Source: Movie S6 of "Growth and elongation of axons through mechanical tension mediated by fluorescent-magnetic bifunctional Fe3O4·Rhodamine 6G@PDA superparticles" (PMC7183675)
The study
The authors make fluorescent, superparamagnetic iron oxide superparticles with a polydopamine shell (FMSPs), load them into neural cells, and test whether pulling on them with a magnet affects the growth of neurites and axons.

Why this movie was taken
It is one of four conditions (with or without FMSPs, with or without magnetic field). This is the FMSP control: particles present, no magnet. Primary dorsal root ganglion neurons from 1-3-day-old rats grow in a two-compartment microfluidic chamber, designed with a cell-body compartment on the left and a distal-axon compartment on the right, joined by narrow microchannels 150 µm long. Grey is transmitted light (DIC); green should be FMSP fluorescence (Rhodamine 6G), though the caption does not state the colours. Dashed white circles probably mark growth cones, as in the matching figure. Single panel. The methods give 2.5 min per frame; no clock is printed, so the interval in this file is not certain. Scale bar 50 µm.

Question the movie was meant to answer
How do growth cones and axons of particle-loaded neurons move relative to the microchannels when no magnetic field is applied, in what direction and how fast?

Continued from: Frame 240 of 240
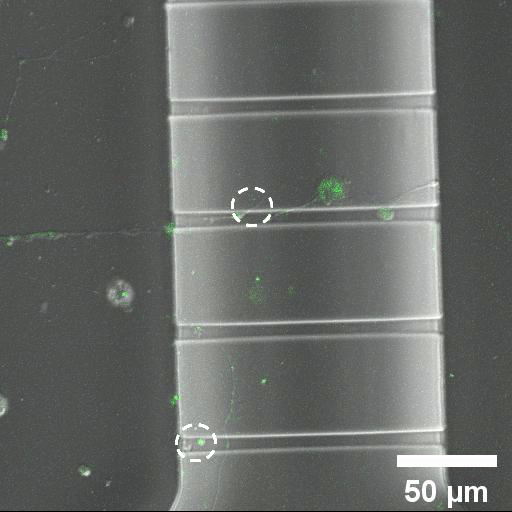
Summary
Dorsal root ganglion axons extend when growth cones couple actin-driven protrusion to adhesion; FMSPs, probably inside endosomes, travel within them. Times assume 2.5 min per frame, about 10 h in total. The first cone advances at 0.35-0.4 µm/min and FMSP cargo confirms entry into a channel mouth by about 1.5 h (frame 36), where it nearly stalls. It restarts near 3.5 h (frame 85), then crosses its channel and the barrier sideways, probably in gaps beneath the device. At the next channel (about 6.1 h, frame 148) it curves back toward the cell-body compartment. A branch grows on to the field's edge and forks. The FMSP-rich tip snaps back near 7.0 h (frames 165-168) and its link to the axon disappears by 7.2 h (frame 173), leaving a round, still cluster. The second cone advances from about 1.8 h, pauses near 3.1 h (frame 76) and its loaded body slips back intermittently, while a thin process persists ahead of it; its marker ends about 40 µm into the barrier region. In the cell-body compartment, cargo in a loaded process reverses repeatedly from about 7.5 h (frame 181).

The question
Partly. Without a magnet, marked cones share no sustained direction. They first move toward the axon compartment (frames 1-32; second cone, 42-76), but the first then runs across the channels (90-134) and backward (134-162), while its branch crosses the next barrier (148-173). Growth is usually 0.3-0.6 µm/min, briefly about 1.2, with stalls near 0.1. Marker withdrawals run from about 0.17 (second cone) to 0.6 µm/min, and the lost branch's cargo withdraws at about 1.4. No marked cone visibly reaches the axon compartment, although an unmarked neurite beside the barrier cell already leaves the barrier on that side. Speeds follow the authors' circles, which move in smooth segments and can differ from the cargo or the thin tip, so short-term pace is uncertain. The frame interval is uncertain, and the barrier measures about 131 µm by the scale bar against the stated 150. Few cones in one field cannot exclude a particle effect. The blank-control movie also shows what looks like the same barrier cell, swelling and exiting neurite, so these two conditions may not be independent fields.

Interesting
A heavily loaded branch is lost while its weakly loaded sibling grows (frames 148-173). Confidence is high that the visible link vanishes, moderate that the branch was pruned, and low that FMSP load played any part; the remaining cluster may be a detached remnant. Imaging membrane, endosome and microtubule-tip labels together across many branches would test this.

Axons cross barrier walls (frames 90-134, 148-173), suggesting that floor adhesion can outweigh channel guidance. I am confident that their paths cross in projection, but only moderately that gaps exist. Axons also lie over the barrier in the blank control and in the particle-plus-magnet movie, so such crossing is not special to this condition and affects direction measurements there too. Confocal z-stacks with a membrane dye could show the gaps; better-sealed devices should prevent crossing.

Cargo and tip move separately. In the cell-body compartment FMSP signal backs up about 15 µm while its process shortens by only about 5 (frames 181-190), and later backs up 19 µm and rebounds, partly by 13 µm in a single frame (frames 210-229). In the second cone, cargo falls back from a thin process that stays and later refills. Bidirectional endosome transport is the likeliest cause of the fast reversals; retraction fibres or zippering may contribute. Confidence in the signal's movement is high, in the cause moderate. A membrane label would separate them; dynein or kinesin inhibition should reduce cargo reversals, and adhesion blockade zippering.

